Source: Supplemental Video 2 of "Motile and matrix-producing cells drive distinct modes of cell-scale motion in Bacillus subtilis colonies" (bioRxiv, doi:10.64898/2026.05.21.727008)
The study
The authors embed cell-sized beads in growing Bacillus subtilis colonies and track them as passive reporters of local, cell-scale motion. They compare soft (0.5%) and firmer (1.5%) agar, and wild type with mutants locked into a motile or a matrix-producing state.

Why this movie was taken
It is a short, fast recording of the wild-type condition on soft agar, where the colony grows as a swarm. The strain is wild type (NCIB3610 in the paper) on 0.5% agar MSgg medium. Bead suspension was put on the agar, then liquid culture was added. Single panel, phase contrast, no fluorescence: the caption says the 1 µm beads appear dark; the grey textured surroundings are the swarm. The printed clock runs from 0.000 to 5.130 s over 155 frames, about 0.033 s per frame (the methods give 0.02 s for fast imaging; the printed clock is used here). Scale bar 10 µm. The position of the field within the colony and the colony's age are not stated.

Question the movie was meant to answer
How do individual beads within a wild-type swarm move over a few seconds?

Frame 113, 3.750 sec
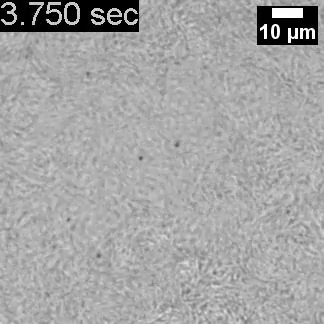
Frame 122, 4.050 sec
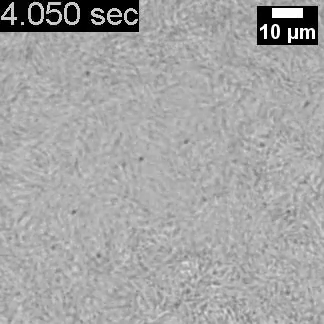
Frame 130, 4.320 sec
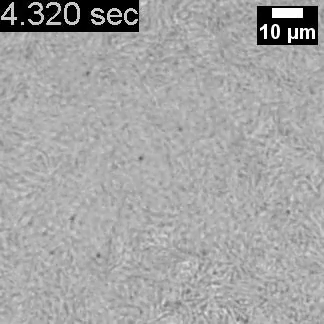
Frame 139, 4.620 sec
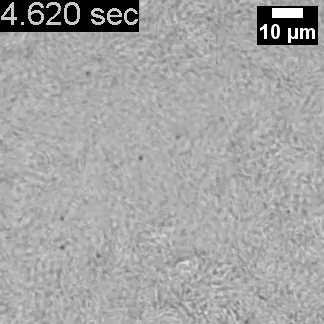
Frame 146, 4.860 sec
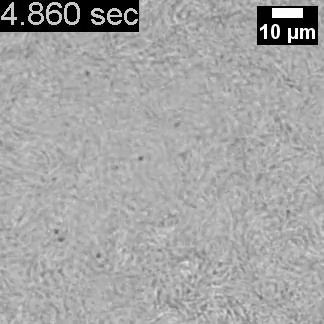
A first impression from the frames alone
A bead confined for about 4 s is released abruptly and then moves like the mobile beads. Seen: this bead stays within about 1 µm of one site from the start. It jumps about 1.5 µm between 4.20 and 4.26 s, passes back near the site by 4.50 s without being recaptured, and leaves the site empty. Established: a free 1 µm bead in water should wander farther than this over 1 to 3 s. It also has more play than the three anchored beads. Inference: this is a third, weakly held class of bead, such as one on a flexible tether (matrix strand, flagellar bundle, chain of cells) or in a cage of slow cells, and it can yield. Held and mobile would then be states a bead switches between, which matters when beads are used as passive reporters.

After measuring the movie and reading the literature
A trapped bead breaks free in a swarm
In a swarm of Bacillus subtilis, one bead that had stayed within about 1 micrometre of a spot for over 4 seconds suddenly moved off and then travelled as fast as its mobile neighbour, and one similar release and one capture were found in the paper's two movies of a mutant whose matrix genes are repressed.

What could not be tested comes first: whether the bead touches the agar, its height, the material that holds it, and what pulled it off. There is one release in wild type and no second wild-type movie.

In this swarm one 1 um bead at the lower left stays put for 127 frames while cells stream past. It never leaves a 1.05 um radius and its MSD is bounded. Between frames 127 and 128 it steps 1.44 um, stays about 2 um out, returns near the site at frame 136 and leaves for good. Its speed and MSD then match those of the mobile neighbour, and the site is empty. Drift is negligible and no other bead is near at release. The first reader's observation stands, with one gap: at frame 37 the neighbour passes over it, and if they swapped there the hold lasted 3.0 s instead of 4.2 s.

The inferred third class is only partly supported. For it, the bead has more play than anchored ones (0.41 against at most 0.10 um), but only along one line, with darkness changing along the line and the escape step lying on it. Against it, the neighbour itself pauses 1.4 s and leaves. A group of slow cells as a cage is not seen: with the neighbour masked, the texture round the site renews at an ordinary rate. One or two caging cells would escape that test.

Both other movies are delta-sinI. In Video 3, none of five loosely held beads came free in 4.6 s, and one mobile bead was caught. In Video 1, one bead held for 3.0 s went free. So change of state was seen in both directions, three clear events in all, and a matrix strand is not required in that mutant. Most loosely held beads did not change while watched.

The paper cites this movie for fast and nearly still beads and suggests some adhere to the substrate. S2 already plots a slow cluster in delta-sinI with two clumps, probably including the loosely held kind. No text or supplement describes a bead changing state; one S4 trace might show it. Reversible trapping of swarm cells and tracer beads stuck in swarm colonies are in print. This is sticking and unsticking, an ordinary kind of event in a new setting. Its use is a caution that 3 s averages can mix states; it says nothing about the hours-long ballistic drift.

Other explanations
1. Transient cage of slow cells or crowding, about 25%. For: neighbour's 1.4 s pause; slow back-and-forth of the cloud over 1-2 s. Against: texture round the site, with the neighbour masked, renews at an ordinary rate (correlation 0.28 at 45 frames; lattice 10th/50th/90th percentile 0.21/0.39/0.61; rank 25%), so no stationary cell group is seen; a cage of one or two cells would escape this test.
2. Stuck to an anchored or pivoting cell or chain, about 15%. For: line-shaped cloud, darkness changing along it, escape along it. Against: loosely held beads in Video 3 are nearly round (0.26 x 0.30, 0.41 x 0.44 um) or mildly elongated (0.32 x 0.43).
3. Identity exchange or detection failure, about 3% for the release. Against: one bead within reach at frames 122-136. An exchange at frame 37 only shortens the hold.
4. Chance pause of a free bead, about 2%. At the measured mobile MSD, staying within 1 um for 3-4 s is negligible (estimate).

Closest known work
Nearest opened: PMC9200279 (passages). In B. subtilis swarms, cells are trapped in stationary aggregates and can leave and resume swarming. Same: reversible trapping beside free motion. Differs: living cells and visible aggregates, stable only with biofilm components; here a passive bead, no visible aggregate, and cases in delta-sinI.
PMC4613199 (opened, passages): tracer beads in a B. subtilis swarm sometimes did not move because they stuck to each other or did not escape from the agar in time. Same: beads held at the agar. Differs: no bead followed through the change.
Abstract only: PMC5491521, bacteria on reversible tethers with confined Brownian motion; PMC11509676, colloids among motile bacteria with non-Gaussian steps; PMC7925071, 1 um beads in curli biofilms.
Left as new: single passive beads seen to change state within seconds in a swarm, in both directions.

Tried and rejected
Stage drift and repeated frames: excluded. First neighbour track lost the bead at frame 37 and was seeded again at 38; a track of a central mobile bead failed and was dropped. The automatic state-change search in Video 1 gave many false hits from drawn trajectories and is not used; of three checked by eye one is clear, one uncertain, one a tracker swap. A first forward track of the clear case jumped to a passing bead and did not confirm it; tracking both ways from frame 70 and site brightness did. My earlier view that delta-sinI figures omit held beads was wrong: S2 plots them. No release rate is claimed.

